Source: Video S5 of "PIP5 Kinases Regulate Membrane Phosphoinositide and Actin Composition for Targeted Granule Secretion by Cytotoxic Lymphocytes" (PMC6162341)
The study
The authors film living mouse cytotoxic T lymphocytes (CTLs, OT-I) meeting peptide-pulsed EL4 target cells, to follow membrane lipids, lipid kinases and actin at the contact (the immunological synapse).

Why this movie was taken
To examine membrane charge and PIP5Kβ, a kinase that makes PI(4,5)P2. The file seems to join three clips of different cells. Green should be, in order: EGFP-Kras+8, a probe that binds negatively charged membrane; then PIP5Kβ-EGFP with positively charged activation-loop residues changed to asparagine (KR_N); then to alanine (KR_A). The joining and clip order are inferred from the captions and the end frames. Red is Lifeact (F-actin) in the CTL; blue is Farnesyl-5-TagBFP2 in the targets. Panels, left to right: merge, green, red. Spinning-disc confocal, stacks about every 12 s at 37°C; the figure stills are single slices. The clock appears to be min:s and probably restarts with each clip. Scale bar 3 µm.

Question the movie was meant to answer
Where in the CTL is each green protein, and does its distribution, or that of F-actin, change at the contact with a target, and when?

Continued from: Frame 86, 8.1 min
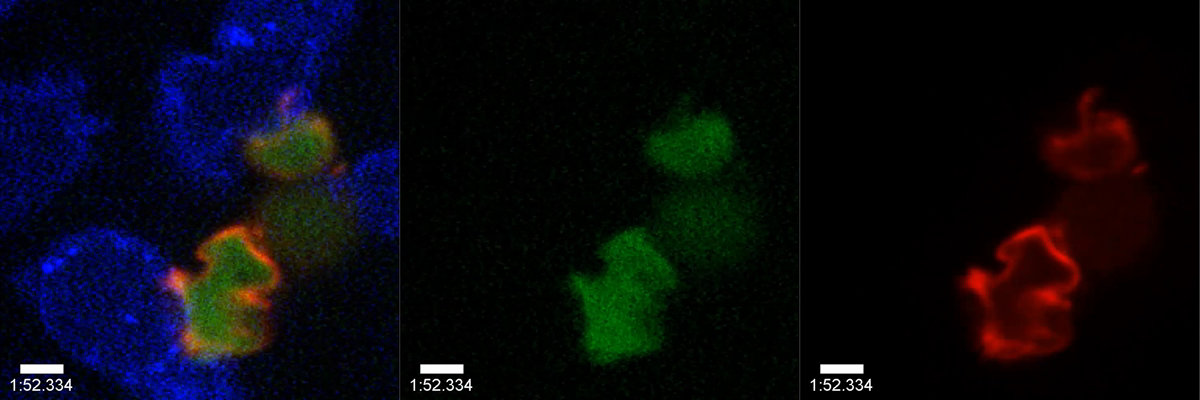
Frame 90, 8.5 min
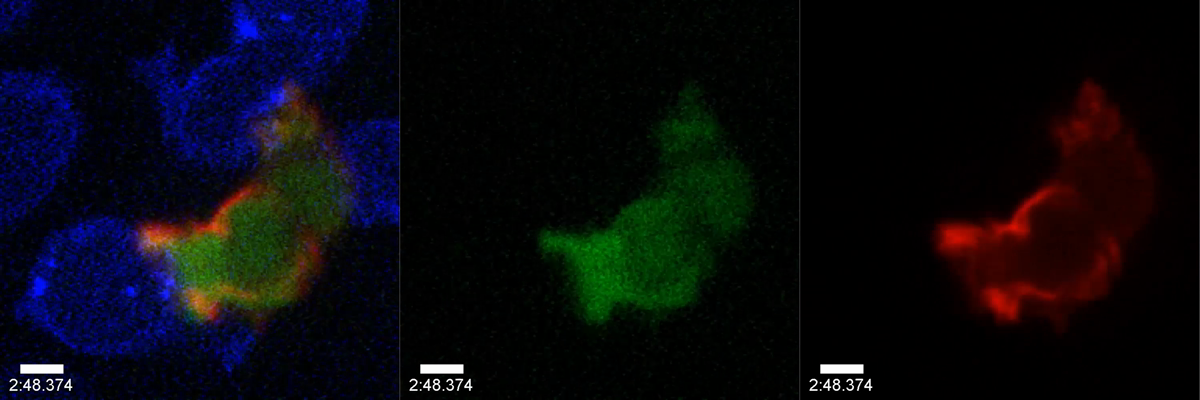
The CTL clears F-actin from the middle of its lower synapse within about a minute, so KR_A, like KR_N, does not prevent clearance in the cell filmed. At 2:20 Lifeact is concentrated at the two contact edges with a thin line between them; by 2:48 that line is barely traceable. The upper edge has stretched along the EL4 cell as a KR_A-containing, actin-rich arm, probably the ring being carried outward in cross-section.

The cell body also seems to move in behind this contact. The internal actin streak is gone by 2:20, and by 2:48 much of the Lifeact boundary between lobe and rounded body has disappeared, leaving their cytoplasm apparently continuous. The upper front shrinks into a dim, ruffled taper joined to the body. This favours one CTL committing to the lower target, although overlapping cells are not excluded.

KR_A remains cytosolic, without a rim at the cleared membrane. A rounded, slightly dimmer zone behind the synapse is probably the nucleus.

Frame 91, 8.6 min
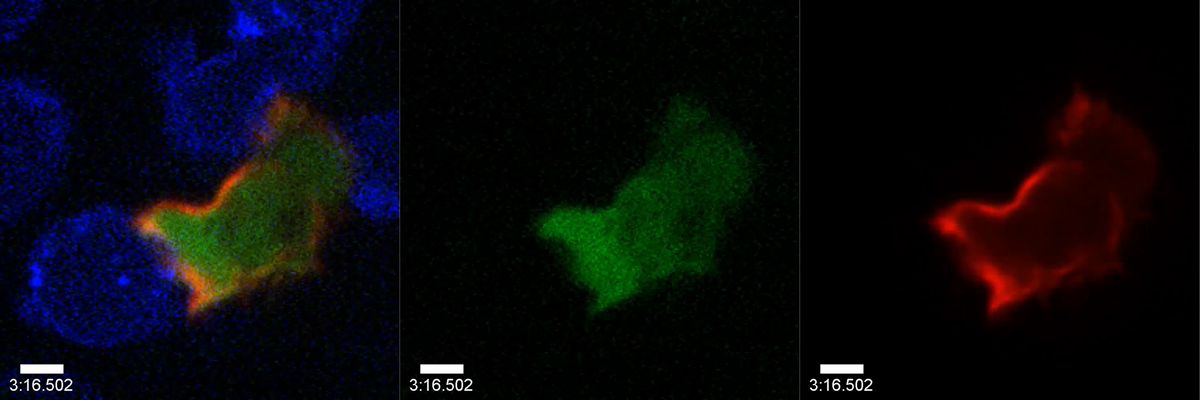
The CTL draws its lobe taut into a wedge with a broad base on the target, and the F-actin clearance becomes less distinct. Lifeact remains strongest at the two contact edges, but the lower mass now reaches up along the synapse, and a weak band links it to the upper corner where the contact was nearly empty at 2:48. The clearance I described is therefore partial or not yet stable; actin may be returning, or the slice may be cutting the ring wall obliquely.

The blunt upper arm fills with KR_A-containing cytoplasm and merges into a smooth, concave actin cortex running back along the body, while ruffles on the opposite side flatten. Cortical tension between the adhering edges and the body would produce this shape. The upper front remains a dim taper, so commitment to the lower target still looks likely.

KR_A fills the wedge up to its corners without a rim, so it stays mostly cytosolic whether synaptic actin is sparse or denser.

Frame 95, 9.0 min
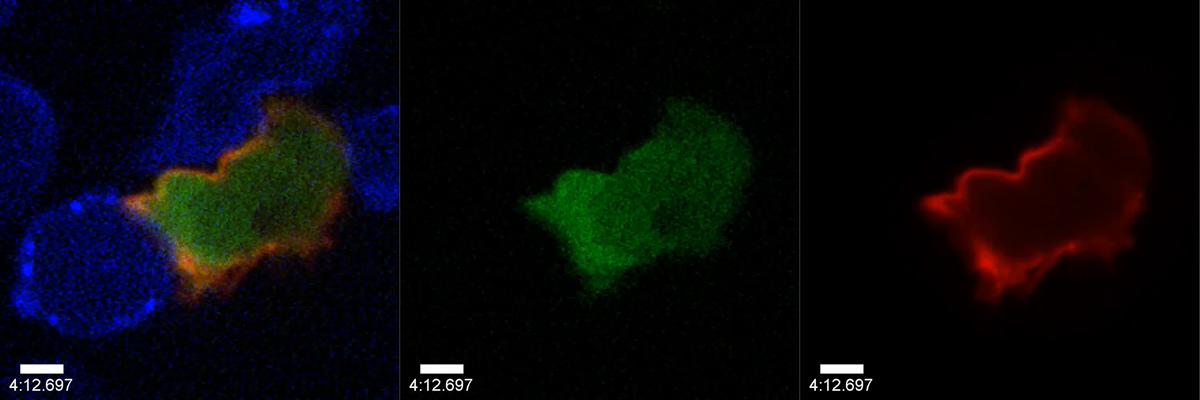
The CTL reopens the middle of its synapse and holds it low in F-actin, so the weak band at 3:16 was transient, or the ring wall crossing the slice, rather than lasting actin recovery. At 3:44 Lifeact sits at the upper tip and in a lower mass with little between them; at 4:12 only a faint line joins them.

The upper arm narrows to an actin-rich spike still attached to the target, while the cytoplasm behind it rounds into a shoulder, probably because cortical tension pulls the membrane back from a fixed adhesion. At the lower edge, the mass loosens into ruffles and folds, suggesting continued actin turnover.

The former upper front is absorbed into a broader, rounded rear, with KR_A continuous from there to the synapse. This strengthens the case for one CTL committed to the lower target. KR_A remains cytosolic and gains no rim at the cleared membrane; its small darker patch is probably an organelle or part of the nucleus.

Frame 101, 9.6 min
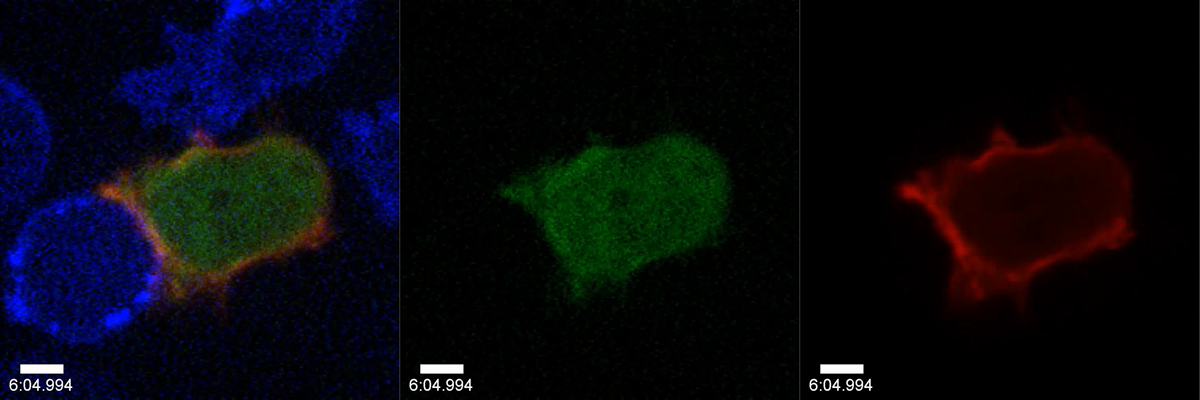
The CTL rebuilds F-actin across its synapse, so the cleared state ends in this cell about three minutes after it was first clear. A thin Lifeact line already joins the contact edges at 4:40, and by 5:36-6:04 it has become a nearly continuous band along the EL4 cell. This outlasts the brief band at 3:16, so true recovery is likelier, although a slice through the ring wall is not excluded. In other work, returning PI(4,5)P2 accompanies actin recovery and the end of secretion; neither is labelled here.

KR_A gains no rim as actin returns, so whatever supports recovery does not visibly draw this mutant to the membrane. The CTL's own PIP5Ks could supply the lipid.

The shoulder and its cleft smooth out and the body becomes a compact oblong, probably through cortical tension. KR_A evens out along it as the body moves up behind the contact. The CTL keeps its actin-rich upper tip attached and, by 6:04, raises a small protrusion toward the other EL4 cell, perhaps renewed probing.

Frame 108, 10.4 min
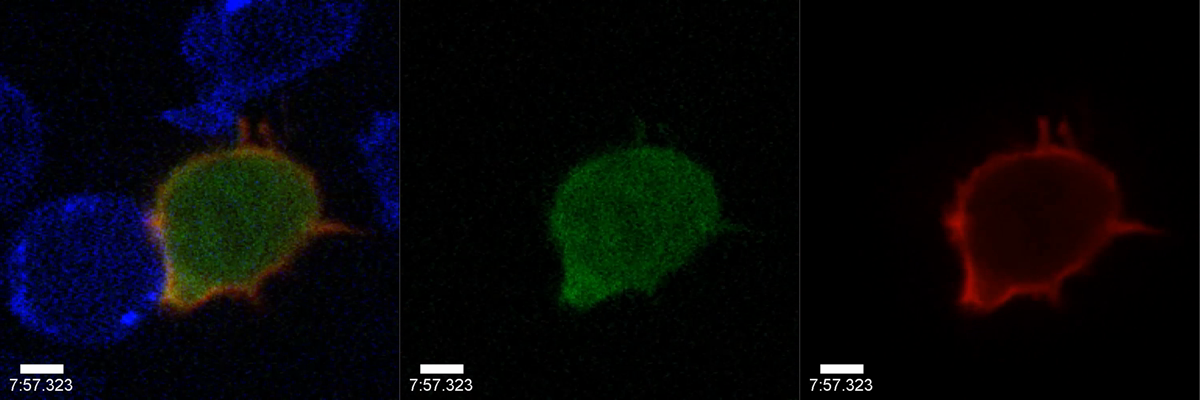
The CTL keeps F-actin across its synapse and begins to withdraw the synapse's edges, so the cell rounds up while still attached. Lifeact continuously lines the contact through 7:57. Such persistence makes true actin recovery more likely than a passing oblique cut, although the line thins again between a small upper bump and the lower corner, to about the level of the free cortex.

The upper tip retracts from the target's flank between about 6:33 and 7:29, and the lower ruffles gather into one actin-rich corner. The oblong body becomes rounder, probably as adhesion at the edges weakens and cortical tension takes over. Thin actin spikes at the rear and toward the other EL4 cell may be retraction fibres or probing filopodia; no new synapse forms.

KR_A fills the rounded body and lower corner, still without a clear rim as actin stays restored, though a weak membrane fraction could be hidden. The engaged target remains rounded, with no visible sign of death.

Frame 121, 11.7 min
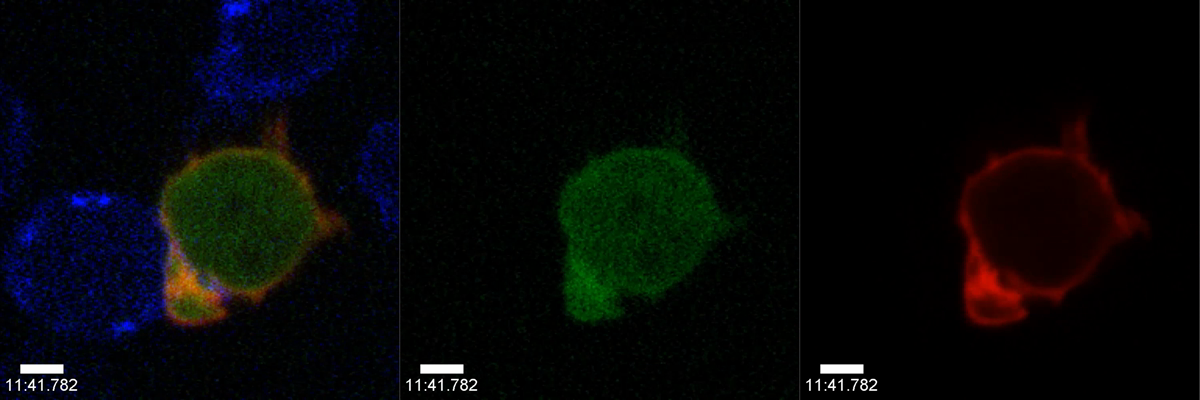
The CTL briefly re-spreads on its target and then withdraws unevenly, drawing a tongue of target membrane into the cleft beside it. At 8:25 a thin, Lifeact-rich protrusion runs back up the target's flank, probably by renewed branched actin growth, so the earlier edge retraction was not the start of steady disengagement. Cytoplasm containing KR_A fills it by 8:53-9:49, re-forming a shallow cup. F-actin lines the contact throughout, rarely weaker than the free cortex, and the centre does not clear as it did at 3:44.

The upper tip shortens by 10:45 and is gone at 11:41, when the body is nearly round. The lower edge bulges into a folded, actin-rich lobe that still adheres, probably as cortical tension rounds the body away from it. Between lobe and body, farnesyl-BFP appears as a patch at 10:45 and by 11:13-11:41 as a thin strand about 5 µm long, brighter than the target's interior and continuous with the target in the slice. The withdrawing CTL is probably pulling or trapping target membrane there, though the target could be extending a protrusion. It has not pinched off.

KR_A enters both edges without a clear rim, so neither re-spreading nor retained actin visibly recruits it. The target still shows no clear sign of death.

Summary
A CTL meets its target with actin-rich ruffles, spreads them into a synapse, then clears F-actin from the centre, leaving actin at the edges. In other work, PI(4,5)P2 is low where actin has cleared, and lytic granules are delivered there (PMC4448150).

In the first cell, the charge probe Kras+8 lines the whole plasma membrane at 0:00 on the clock. The synapse forms by 1:15 and F-actin thins from 1:40, its weakest part nearing free-cortex level by 3:21. The probe line at the contact is lost between 3:21 and 3:46. The centre stays open, apart from brief bridging, until the clip ends at 9:13.

The KR_N cell keeps its kinase in the cytosol from 0:00, cups its target by 2:00 and opens a narrow actin gap by 4:24, still present at 5:59.

The KR_A kinase is also cytosolic. Its CTL touches two targets, favours one, and clears actin by 2:48 and again at 3:44-4:12. F-actin returns by 5:36-6:04, and the cell re-spreads at 8:25-9:49 before rounding up by 11:41 with a strand of target membrane beside it.

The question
Partly. Kras+8 sits on the plasma membrane. At the contact it is about 0.3-0.45 of the free rim from 1:15 to 2:56 and absent from 3:46, while the free rim persists. This fits charge loss, but at 1:15 free edges of the same protrusion are equally dim, and the later contact may be cut obliquely.

KR_N and KR_A are already cytosolic at 0:00 in their clips (4.3 and 7.5 min), with edge no more than about a tenth brighter than interior throughout. In another movie of this study, unmutated PIP5Kβ has a rim four to five times brighter than the interior. Loop positive charge therefore probably helps anchor the kinase, directly or through specific lipids.

F-actin clears in all three cells (by 3:21, by 4:24, by 2:48) and returns lastingly only in KR_A. One cell per construct cannot establish rates.

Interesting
1. In the first cell, actin thinning (1:40-2:56) precedes final loss of the charge-probe line (3:21-3:46). Complete charge loss may therefore not be needed to start clearance, although the contact's partial probe deficit could be. I am moderately unsure, because time points are 25 s apart and the cells tilt. Faster volumetric imaging with a neutral membrane marker and a PI(4,5)P2 sensor would test the order.

2. The KR_A cell restores synaptic F-actin and briefly re-spreads without visible kinase recruitment. Endogenous PIP5Ks may supply the lipid, or recovery may not need it. Recovery is likely, its cause unknown. Filming KR_A in PIP5K-deficient CTLs with a PI(4,5)P2 sensor and a secretion reporter would separate these.

3. As the KR_A cell withdraws, a farnesyl-BFP strand about 5 µm long, joined to the target, appears between its body and lower lobe (10:45-11:41). It could be membrane pulled out by adhesion, an early step of trogocytosis, or a protrusion made by the target. I am fairly confident that it is target membrane, but not of its fate. Three-dimensional imaging through detachment, followed by flow cytometry for target membrane on separated CTLs, would test it.

